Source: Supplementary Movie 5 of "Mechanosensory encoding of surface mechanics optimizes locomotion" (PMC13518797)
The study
The authors ask whether the gentle-touch receptor neurons of the C. elegans body wall also work during crawling, and whether they are linked to proprioceptive neurons such as DVA and PDE. They use calcium imaging, traction force microscopy, behaviour tracking and simulations.

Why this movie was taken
To record DVA while the body wall is pushed. A control young adult worm expressing the calcium reporter GCaMP6s in DVA (brighter when calcium rises) is held in a microfluidic trap and given three mechanical stimuli at the PVM neurites, in the posterior body. By the methods, each is a 2 s pressure 'buzz', after 10 or 20 s of baseline, with 20 s between stimuli; exact times are not marked in the frames. Single greyscale panel, presumably the GCaMP channel; widefield, 40x objective, 10 frames per second by the methods. Printed clock 0.0 to 79.8 s. Scale bar length not stated. No structure is labelled, so which bright object is DVA is not marked.

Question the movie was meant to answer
Does the calcium signal in DVA change when the body wall is mechanically stimulated, and if so, how and when?

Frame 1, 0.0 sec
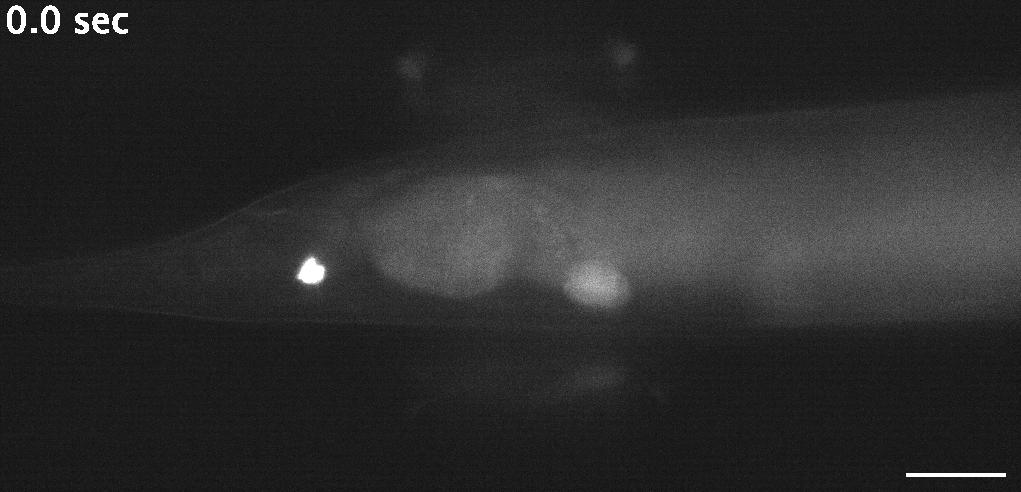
The tail of a young adult worm lies in the trap, tapering to one end. DVA is a single interneuron whose cell body sits in the dorsorectal ganglion near the rectum, and its long process runs through the ventral cord to the nerve ring. Other work shows that DVA is itself a stretch-sensitive proprioceptor that helps set body bending during crawling. PVM, by contrast, is a gentle-touch receptor that opens MEC-4-containing channels when the cuticle is indented, and the connectome gives it synaptic contacts with DVA. A push on PVM's neurites could therefore reach DVA through PVM, through other touched neurons such as PDE, which synapses strongly onto DVA (PMC4148232), or by straining DVA's own process directly. This movie alone cannot separate those routes.

The compact, intensely fluorescent body in the tail is most likely the DVA soma, judging by its size, position and strong GCaMP6s signal. The large dim oval just ahead of it is probably the end of the gut near the rectum. The smaller, brighter patch further forward lies in line with the gut, so it is probably an autofluorescent part of the hindgut, although a cell carrying a marker is possible. The diffuse glow of the trunk is probably mostly gut autofluorescence too.

By the protocol, DVA should be at its pre-stimulus baseline. Its brightness reflects reporter abundance as well as calcium, so one frame cannot show whether the neuron is quiet. The soma already looks clipped at full white, so a further calcium rise might appear mainly as a larger bright area.

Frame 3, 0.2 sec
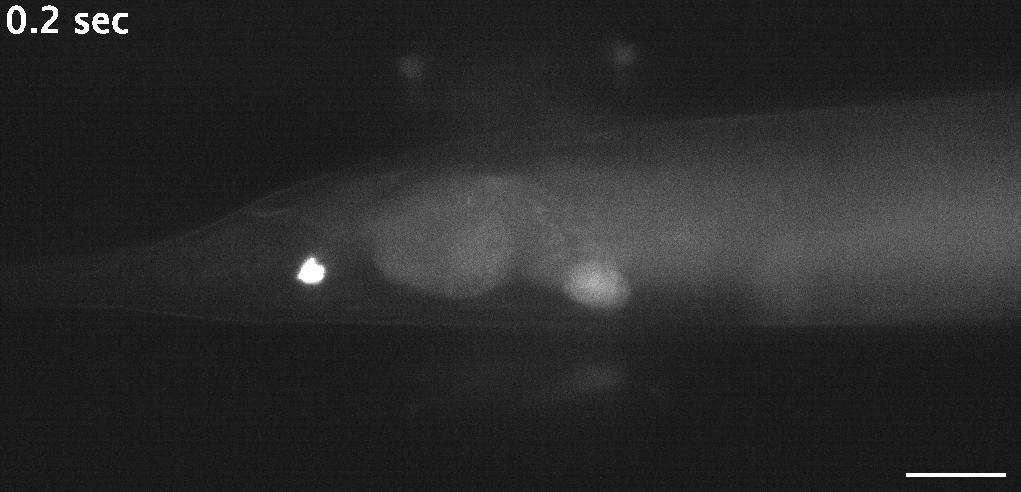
DVA shows no visible calcium change over these 0.2 s. The presumed soma keeps the same outline, clipped area and place in the tail, and the tissue around it holds still apart from frame-to-frame flicker. That fits the protocol, which puts the first push at least 10 s after recording starts, so the neuron should still be at rest in the held worm.

The interval is also too short to establish a baseline. GCaMP6s takes roughly a tenth of a second or more to brighten and about a second or longer to dim in other neurons, so slow drift or spontaneous activity in DVA would hardly register yet. Because the soma is saturated in the display, a modest calcium change inside it could also be hidden. The steady position of the soma is useful, though: a later brightening without displacement would be easier to attribute to calcium than to movement through focus.

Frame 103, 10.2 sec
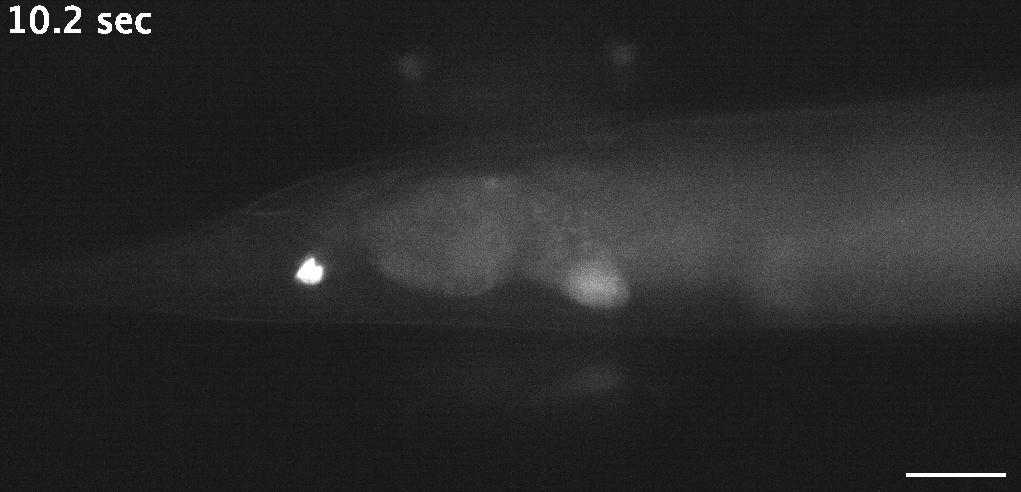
DVA shows no sign of a spontaneous calcium transient over these 10 s. The presumed soma remains a compact, clipped spot, but its saturated core shrinks by roughly a third, fastest in the first 2 s. The trunk's diffuse glow fades in step and just as steeply at the start, most likely because gut autofluorescence bleaches under continuous illumination, so GCaMP6s in DVA is probably bleaching slightly too. A slow fall in DVA's calcium cannot be excluded.

The soma's notch becomes clearer and granules in the tissue ahead of it sharpen, so the worm has probably also settled slightly through focus, which explains the altered outline better than calcium does. Clipping could still hide small calcium fluctuations.

If the baseline was 10 s, the first push would have only just begun; if 20 s, it is still to come. The body wall in view shows no abrupt deformation, and 0.2 s would leave GCaMP6s little time to report a response, so the lack of brightening does not yet count against mechanical activation.

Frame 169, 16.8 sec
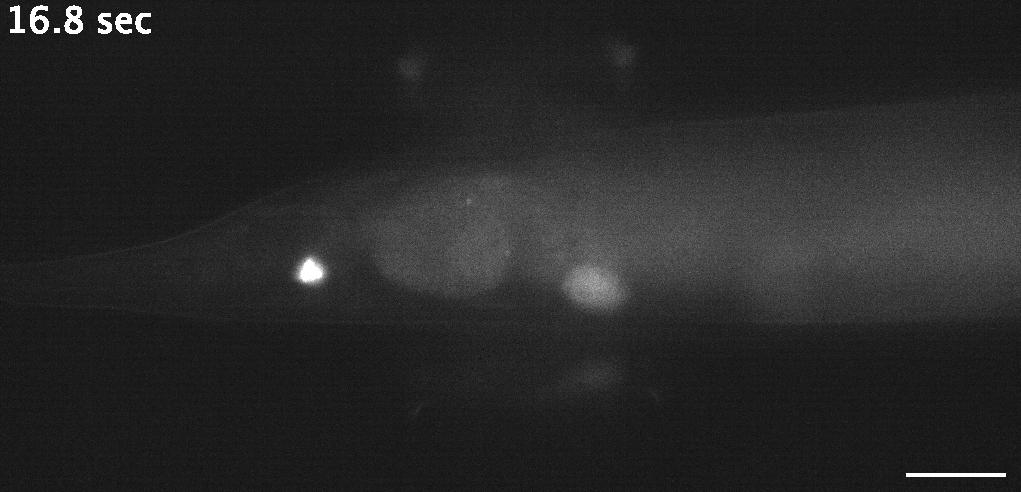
DVA still gives no convincing calcium transient. From 10.2 to 15.6 s the presumed soma keeps its notch, clipped area and position. A push at 10 s would by now have left several seconds for a GCaMP6s response, and no indentation of the body wall is visible either. The simplest reading is that the first push is still to come, as with a 20 s baseline, though an unseen push without a detectable DVA response is also possible.

Between 15.6 and 16.8 s the tail shifts abruptly relative to the focal plane. The soma loses its notch and gains a soft halo, the granular tissue ahead of it blurs, and the outline near the tail tip sharpens. Everything changes at once with almost no sideways displacement, so the halo is better explained by defocus than by calcium. The cause could be a muscle contraction in the held worm, a pressure change in the trap, or refocusing; timing alone does not mark this as a stimulus.

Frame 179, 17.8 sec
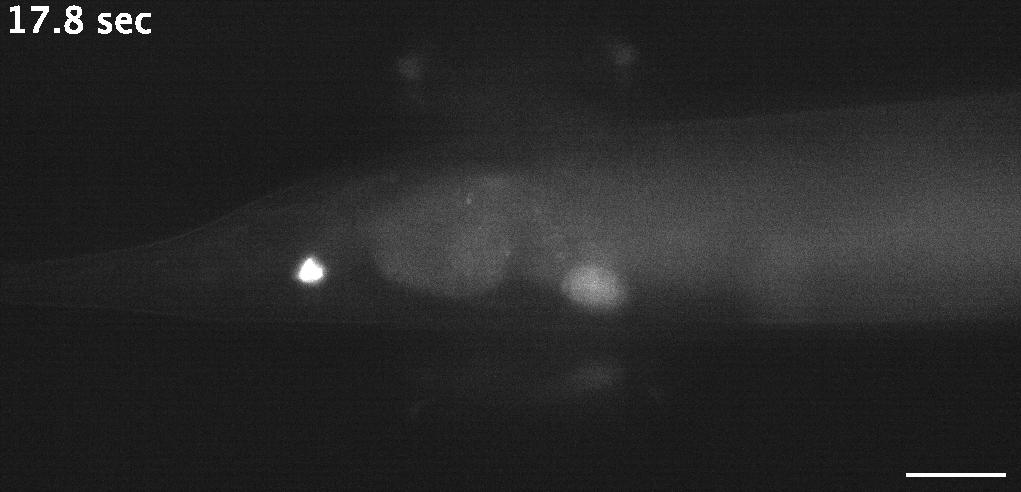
The held tail passes through a different focal plane and back within a second, and DVA shows no calcium response that can be separated from this. By 17.2 s the presumed soma looks lobed, with a smaller clipped core that almost vanishes at 17.4 s, while granules in the trunk sharpen and the bright gut patch takes on a drawn-out shape. At 17.4 s a bright spur leaves the soma on its head-facing side, probably the start of DVA's process, which supports the view that this body is a neuron. By 17.8 s everything resembles 16.8 s again. GCaMP6s dims over about a second or longer in other neurons, so such a quick, shared reversal points to changing depth or a slight roll. The soma ends with about the same clipped area as before, so any lasting rise is either absent or hidden.

Return to a similar position makes gradual settling unlikely. The marks outside the worm change sharpness at the same time, no "pressure on" label appears, and the body hardly moves sideways. Refocusing or movement of the whole device is therefore the best explanation, and muscle twitching or the pressure stimulus is a poorer one.

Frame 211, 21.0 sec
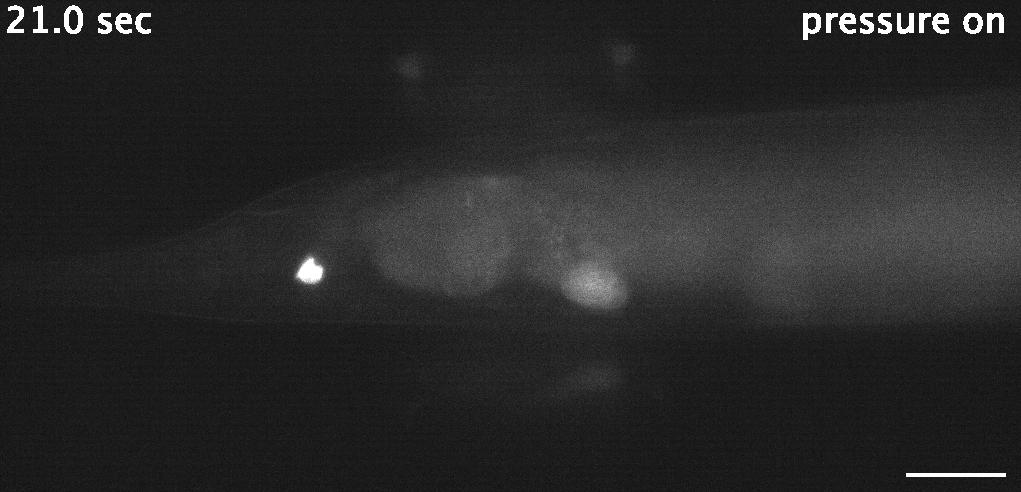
The first marked push on the body wall has begun, but DVA shows no clear calcium response yet. "Pressure on" is absent at 20.4 s and present at 21.0 s, so the baseline was about 20 s. Across the onset the presumed soma keeps its notch, clipped area and position. With at most 0.6 s of pressure, touch channels could already have opened in PVM and strain could have reached DVA directly, but a slowly building GCaMP6s signal might still be small, and clipping could hide it.

Before the push, between 18.8 and 19.4 s, the tail moved back through focus: the notch and the granules ahead of the soma reappeared while the outline near the tail tip faded. The shifts at 15.6–17.8 s came before this marked pressure and so were not its effect. No indentation is visible, so the deflected wall may lie outside the view or focal plane.

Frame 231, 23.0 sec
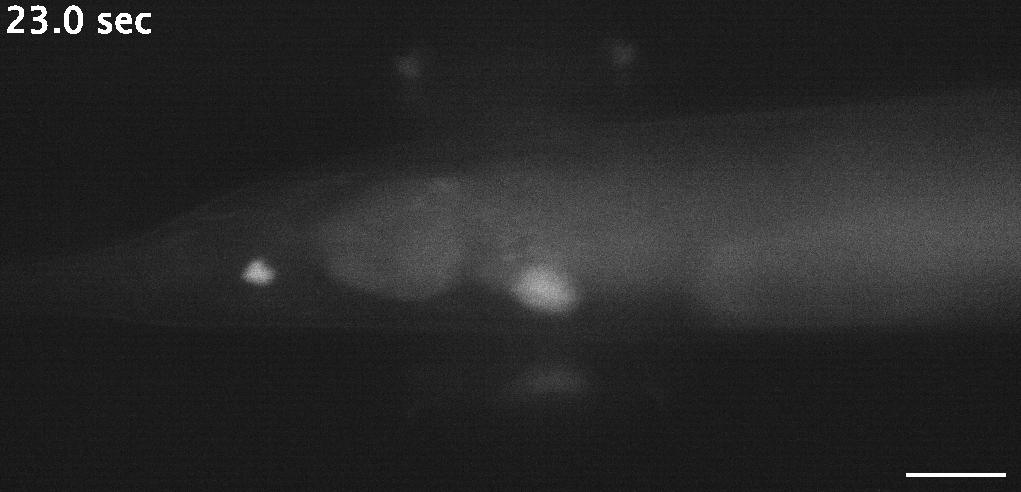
DVA loses calcium signal during the push rather than gaining it. Between 21.0 and 21.2 s the tail slides sharply toward its tip, by about two soma widths, probably because the pressure displaces the held body. The soma is still fully bright at 21.4 s; its saturated core shrinks from 21.6 s and is gone by 22.4 s, and the signal keeps falling to 23.0 s, when "pressure on" has gone.

Defocus alone explains this poorly: at 22.4 s the soma is compact and notched yet already dimmer, while the bright gut patch keeps its brightness. The fall, with a time constant of about 1.3 s once it is unsaturated, suits calcium being cleared and GCaMP6s releasing it after calcium entry drops. Calcium entry probably fell within about 0.4 s of the slide. DVA was therefore probably tonically active, not at rest as I assumed earlier.

Underneath, PVM may inhibit DVA, directly or through other neurons. Alternatively, stretch may act on DVA itself: other work shows that tension can silence it through the potassium channel TWK-16. The displacement keeps that route open.

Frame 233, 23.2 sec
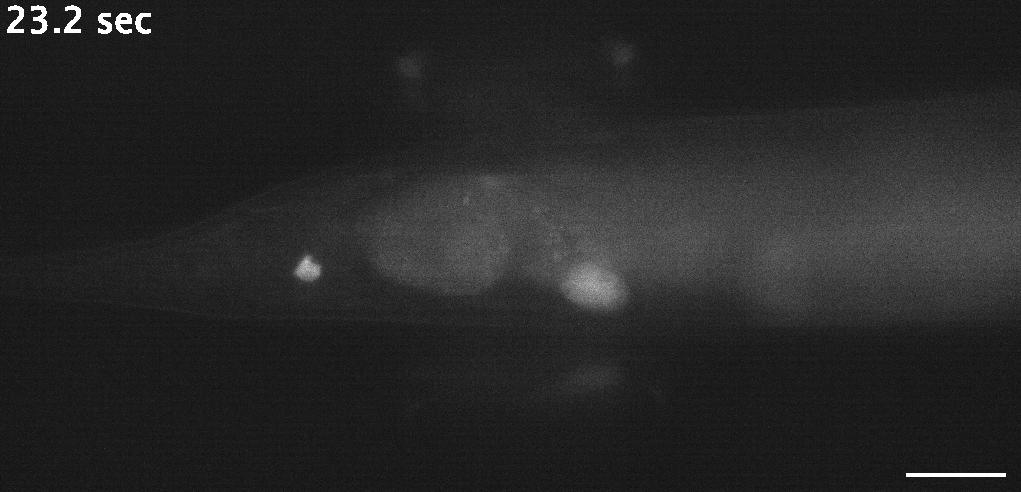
The worm's body recoils as the pressure comes off, while DVA stays in its low-calcium state. Within 0.2 s the presumed soma and the bright gut patch move toward the head together by about two soma widths, while faint marks outside the worm stay put. The body is therefore moving within the trap, most likely springing back from the slide toward the tail tip at pressure onset.

The recoil also tests the defocus explanation. The soma regains a crisp, notched outline and the granules ahead of it sharpen, yet DVA remains unsaturated grey. This strengthens the case for a real calcium decrease. The lack of recovery is not surprising: even if inhibition or tension ended with the push, calcium entry would have to resume and GCaMP6s rebind it.

The soma and gut patch keep the same spacing, so there is no sign of release from lengthwise stretch here. DVA's process near the push could still have been strained out of view.

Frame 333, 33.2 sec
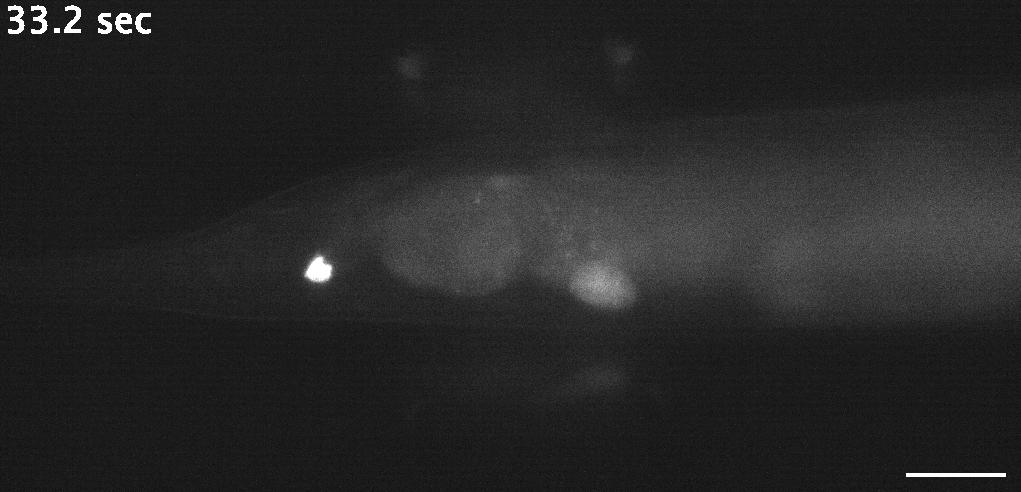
DVA stays in a low-calcium state for several seconds after the push, then switches back on. The presumed soma keeps dimming after the recoil and is faintest near 26.4 s, at about half its level at release. It starts to climb at about 27.2 s, saturates again from 29.2 s and is clipped white by 30.0 s, where it stays. Its notch, the nearby tissue and the bright gut patch hardly change, and the body only creeps slightly toward the head. This strongly supports a real, reversible calcium decrease and rules out bleaching or reporter loss as its cause.

Slow calcium clearance and GCaMP6s unbinding could account for part of the tail, but a signal that begins to climb only about 4 s after release suggests that calcium entry stays suppressed after the push. Prolonged synaptic or peptide inhibition, or slowly relaxing tension in DVA's process, could do this. The climb steepens after a slow start, so calcium entry probably resumes decisively, though clipping hides any overshoot. One trial cannot exclude a coincidental spontaneous pause; the next push will test that.

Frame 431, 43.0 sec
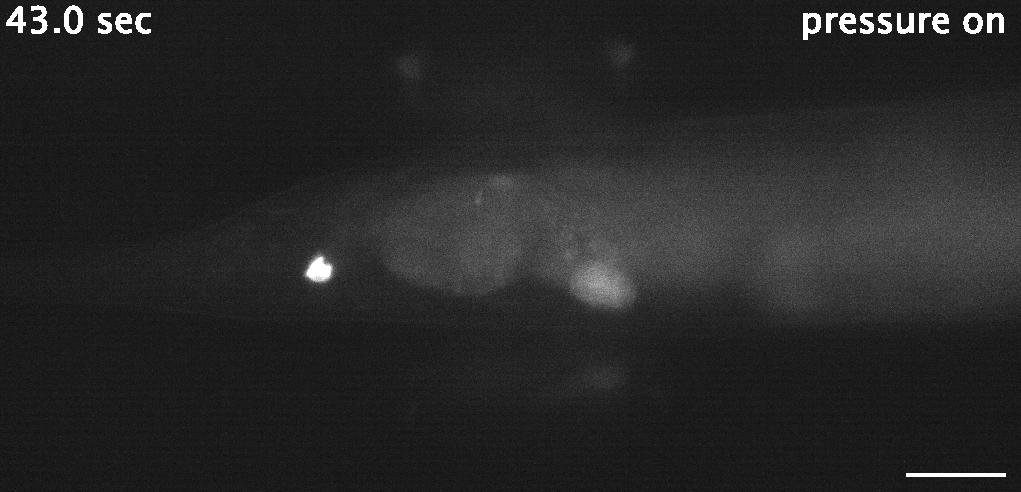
DVA holds its recovered high-calcium state for the whole unstimulated interval, so the fall during the first push left no lasting depression. The presumed soma stays clipped white and notched from 33.2 to 41.4 s, with only a slight shift. Together with the long bright baseline before the first push, this makes a coincidental spontaneous pause less likely: a dip lasting several seconds would have been noticed, although clipping could hide small fluctuations. Sustained calcium entry probably reflects steady depolarisation. That is safer than the "tonic firing" I suggested earlier, because many C. elegans neurons signal with graded potentials.

The second marked push starts between 41.4 and 43.0 s, yet at 43.0 s DVA is still bright and the tail has not slid toward its tip. In the first trial, that slide followed the label's appearance and the dimming came later still. The force has therefore probably only just begun to act, and the missing response does not yet count against inhibition.

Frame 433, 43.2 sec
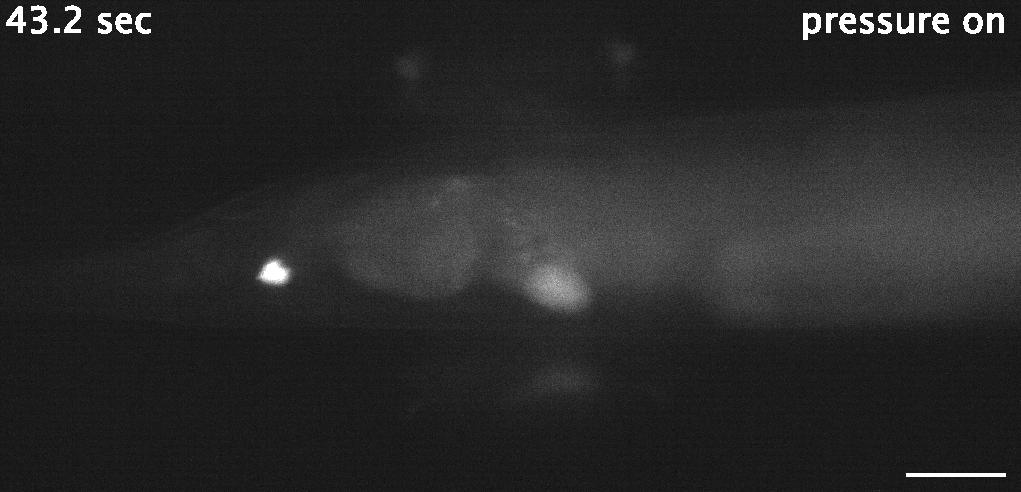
The second push now reaches the body mechanically, while DVA is still in its high-calcium state. Within 0.2 s the presumed soma, the tissue ahead of it and the bright gut patch all slide toward the tail tip by more than a soma width, while the marks above the worm stay put. The first push drove a similar slide between 21.0 and 21.2 s, 22 s earlier, as expected for a 2 s push plus a 20 s gap. That timing makes the pressure, rather than a spontaneous twitch, the likely cause.

The soma stays clipped white, so sliding alone does not immediately dim DVA. Its notch fills in and its edge softens as granules ahead blur, which suggests motion or defocus rather than a calcium rise. The soma and gut patch keep their spacing, so this stretch of tail moves without obvious lengthening; strain nearer the push remains possible. In the first trial dimming became clear about half a second after the slide, so inhibition is not yet tested here.

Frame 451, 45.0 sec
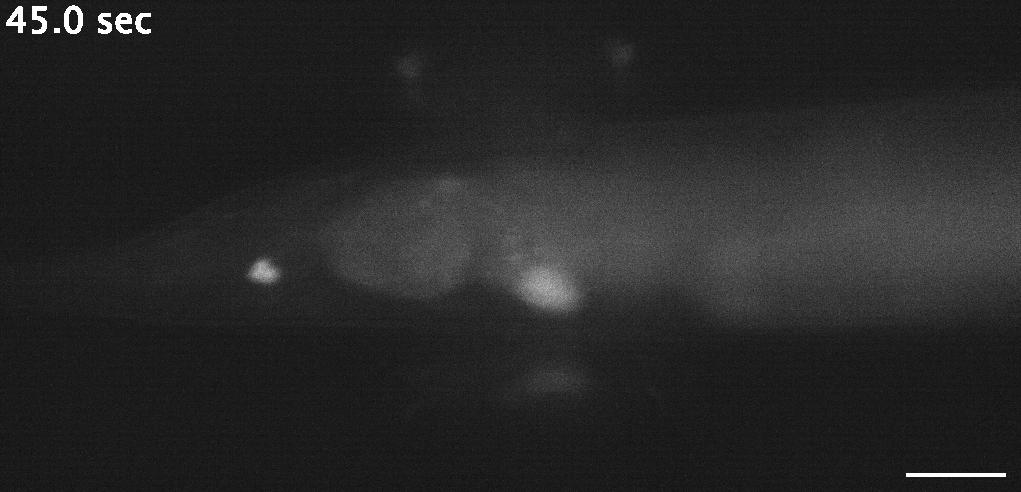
DVA loses calcium again during the second push, so the first dip is unlikely to have been a coincidental pause. The presumed soma is still clipped white at 43.6 s, clearly loses its saturated core from 43.8 s, is unsaturated by 44.6 s and keeps fading to 45.0 s. The body finishes sliding toward the tail tip by about 43.6 s and then stays nearly still. The soma therefore dims in place, keeping its notch, while the bright gut patch hardly changes, which argues against motion or defocus.

The decline is clear about 0.6 s after the slide, but clipping hides its true start. Calcium entry may have dropped almost at once, with clearance and GCaMP6s unbinding setting the gradual fall. Inhibition through PVM and tension on DVA itself both still fit.

"Pressure on" has just gone, yet the body has not recoiled, so the tail is probably still displaced by the push, as at 23.0 s.

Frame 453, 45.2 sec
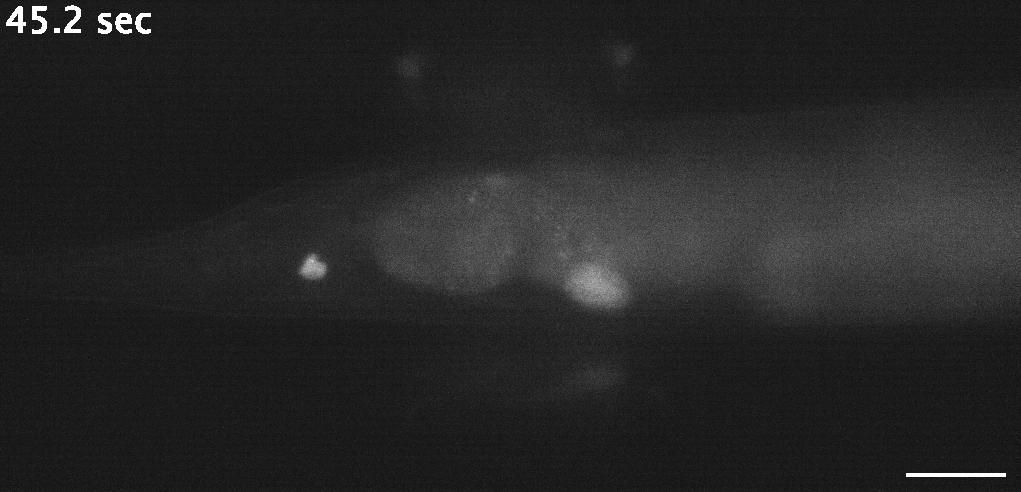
The body wall is released from the second push and the tail springs back, while DVA remains in its low-calcium state. Within 0.2 s the presumed soma, the tissue ahead of it and the bright gut patch all move toward the head by more than a soma width, keeping their spacing, while the marks above the worm stay put. The slide and recoil are about 2 s apart in both trials, so they track the mechanical push well.

Granules sharpen and the soma regains a crisp notch, yet it stays unsaturated grey, so defocus again cannot explain the dimming. An unchanged signal this soon is expected, because calcium entry would have to resume and GCaMP6s rebind it.

The visible tail recoils quickly and elastically. If DVA again stays low for seconds, tension that simply follows body displacement would explain it poorly; lasting inhibition, or slowly relaxing strain in DVA's process out of view, would fit better.

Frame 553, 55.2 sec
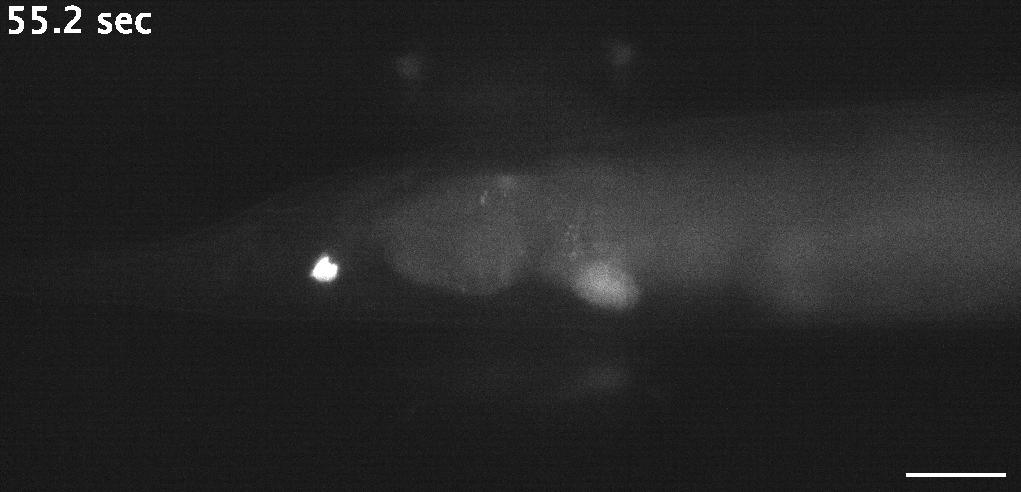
DVA again stays in a low-calcium state after the push, then switches back on, so dip and recovery now repeat across two trials. The presumed soma is faintest at 46.8 s, scarcely brighter at 48.4 s, mostly clipped white by 50.2 s and fully so from 52.0 s. Its notch stays crisp while the bright gut patch hardly changes, so calcium entry resuming explains this better than focus.

Most of the tail's remaining creep toward the head occurs by 46.8 s, leaving only slight drift, yet DVA stays dim until at least 48.4 s. Tension that follows visible body position therefore fits poorly. Lasting inhibition downstream of touch, synaptic or peptidergic, fits better, though slowly relaxing strain in DVA's process out of view remains possible.

At 5 s after release DVA is nearly recovered, whereas at the same delay in the first trial it had only begun to brighten. The inhibition may be weakening with repetition, but two trials could simply vary.

